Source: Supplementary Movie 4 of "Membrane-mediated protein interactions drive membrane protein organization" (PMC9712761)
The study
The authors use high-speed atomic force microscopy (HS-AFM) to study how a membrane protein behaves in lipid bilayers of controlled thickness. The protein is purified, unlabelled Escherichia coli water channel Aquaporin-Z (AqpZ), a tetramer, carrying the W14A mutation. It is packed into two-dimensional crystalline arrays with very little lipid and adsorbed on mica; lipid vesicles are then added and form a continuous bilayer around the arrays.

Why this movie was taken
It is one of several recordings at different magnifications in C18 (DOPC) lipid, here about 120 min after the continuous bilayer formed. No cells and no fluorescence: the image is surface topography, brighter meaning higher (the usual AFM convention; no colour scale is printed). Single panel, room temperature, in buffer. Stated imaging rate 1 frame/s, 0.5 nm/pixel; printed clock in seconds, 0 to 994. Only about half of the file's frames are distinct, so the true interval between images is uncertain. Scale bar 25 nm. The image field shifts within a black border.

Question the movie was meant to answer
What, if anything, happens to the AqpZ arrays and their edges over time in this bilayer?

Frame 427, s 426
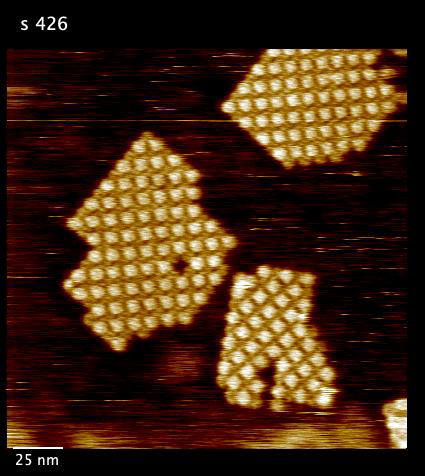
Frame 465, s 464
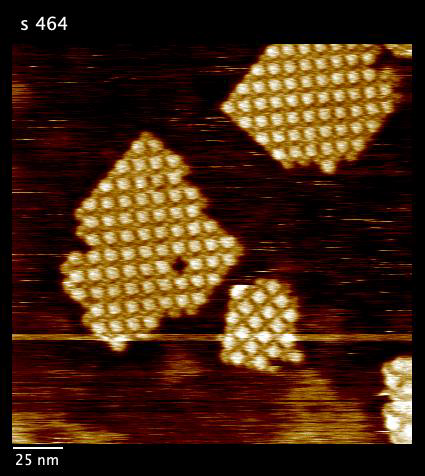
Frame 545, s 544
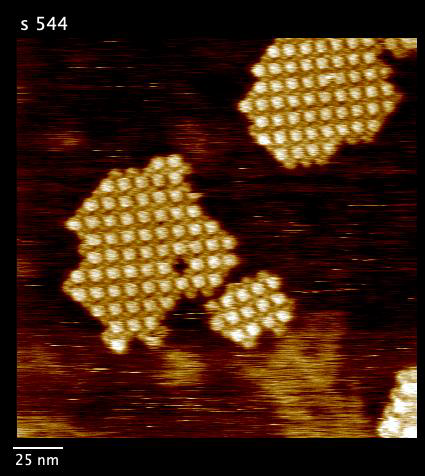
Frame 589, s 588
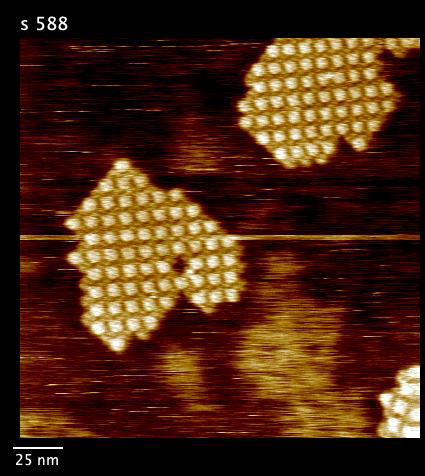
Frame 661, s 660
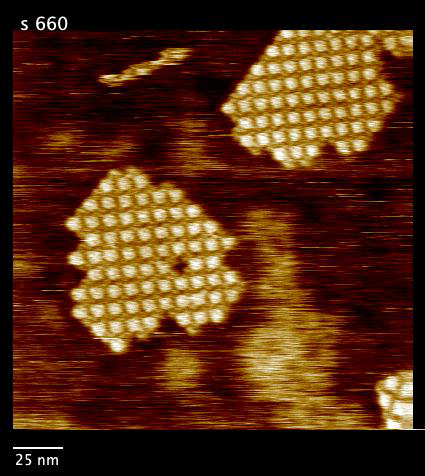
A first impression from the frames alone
Haze patches lie largely where arrays used to be. Seen: the sheets are aligned on the central array, and the large haze from about 540 s fills much of the former footprint of the lower-right array, with a right-hand limit close to the old right border. A small patch below the central array, visible from about 426 s, lies near the site of the first lost cluster. A third, clear from about 588 s, lies where the central array's facet toward the upper array had been. Counter-evidence: some hazy patches lie where no array was seen, and parts of the vacated facet stay dark. Inference: dissolved arrays may leave a trapped pool of mobile tetramers, or leave altered bilayer or support contact that captures passing ones. Arrays and haze could also share the same sticky support areas.

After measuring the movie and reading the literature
Moving-protein haze partly fills sites of lost arrays
In one recording, blurry raised patches (probably fast-moving water-channel proteins) came to fill most of one of four places that protein arrays had left, mostly after a delay and spreading from haze that was already there, and nothing similar was seen in the one other movie where it was measured.

First, what is untested: protein-free bilayer, raw heights, height spectroscopy in the haze and substrate imaging are not available, so what the haze is made of and why it stays in place are inferences.

The question is whether arrays that break up leave something behind. Hazy raised patches do sit more often on former array sites: all four vacated sites exceed the 9% hazy fraction of never-array membrane, but only one of four, the lower-right array's, is mostly filled (74%; the others 17-28%). Random shifts give p=0.001-0.045, from what is mostly one patch in one field. The display exaggerates the effect, because rows crossing an array have a darker, clipped background. I compared only pixels within the same row, and the haze survives.

It is probably mobile AqpZ. In the two main patches the signal is nearly independent between lines, with the streak length of single passing molecules and heights from near lipid to near array. The third patch is more correlated, which fits less well. The authors describe diffusing AqpZ as areas of increased height. Soft or detached bilayer is not excluded.

Timing mostly argues against a pool left by dissolving protein. At 288-528 s, 12-21% of the vacated lower-right area was hazy against 4-16% in the ring outside; at 576 s it was 62%. Against this, a quarter of pixels filled within 16 s, and small vacated areas were up to 41% hazy before 200 s. Haze was present below and right from about 134 s and spread upward at 538-590 s. The small patch near the first lost cluster switched on in one image step at 412 s, about five minutes after the cluster was last seen, and largely off at 878 s. Other patches lie where no array was seen.

One feature favours site memory. Over part of its length the haze's right limit stays within 2-12 px (1-6 nm) of the original border for about 400 s, although that strip had been vacated and dark. Above and below it departs. A pre-existing boundary that stopped both array and haze explains this equally well.

Movie 7, the only other movie measured, goes against a general rule: its arrays shrink to under a third, yet vacated membrane stays dark, and a hazy spot persists where no array was seen. It lasts 196 s, so a delayed filling could be missed. Movie 5 shows transient haze and was not measured.

I conclude that the overlap is partly real for one array, and that location-dependent gathering of mobile protein explains it better than a remnant of dissolution. The paper reports the mobile haze but, in the parts I read, not its persistent patches. Searches found no report of array footprint memory.

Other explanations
(1) Residual pool left by the dissolving array, about 12%. For: overlap, and the 16 s median delay for area vacated at 520-560 s. Against: area vacated at 200-460 s waits a median 88-304 s, haze pre-exists outside, movie 7 shows none; free tetramers at the paper's about 0.6 um2/s should disperse at once (inference).
(2) The array leaves an altered bilayer or support that later captures passing tetramers, about 12%. For: delayed filling and a boundary section near the vacated border. Against: boundary departs from the footprint above and below; movie 7 shows none. Not separable here from pre-existing heterogeneity that also hosted the array.
(3) Raised, loosely attached or soft bilayer, or material beneath it, without extra protein, about 13%. For: unimodal heights (skew 0.2-0.3), abrupt on/off of the small patch, row and frame correlation of the facet patch. Against: heights reaching array level with independent lines in the two main patches.
(4) Row levelling and display clipping as the whole cause, about 3%. It exaggerates the sudden appearance around 540 s, when background in those rows rose from about 0.04 to 0.1, but cannot make contrast within a row.

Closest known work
Nearest: PMC9712761 (source, opened in passages): same system; identifies blurred raised bilayer as rapidly diffusing AqpZ. Left as new: patches that persist at fixed places about 120 min after bilayer formation, and their partial overlap with one lost array, in one movie. PMC6255864 (opened in passages): HS-AFM of annexin-V; molecules too fast for imaging appear as streaks whose mean height and abundance approximate coverage, with a warning about tip parachuting; same signal, peripheral protein, no site memory in the passages read. PMC12412613 (opened in passages): FocA/GlpF clusters, same preparation; nothing on haze at former cluster sites in the passages read. PMC5449048 (abstract only): review of support effects on bilayers; general background for the heterogeneity explanation.

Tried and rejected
Raw background maps set aside because row levelling and clipping mimic haze appearing as arrays shrink; replaced by in-row contrast. Haze moving with the scan window was rejected, since it stays with the sample. A strict reading of the shift test was rejected because the haze is mostly one blob in one field. The first movie 7 segmentation gave vacated area 95% hazy early, falling to 5%; its masks had gaps inside arrays, so this was replaced in a check with a filled mask, a 0.08 threshold and a start at 30 s. A tetramer count for the haze was not attempted because height is uncalibrated.

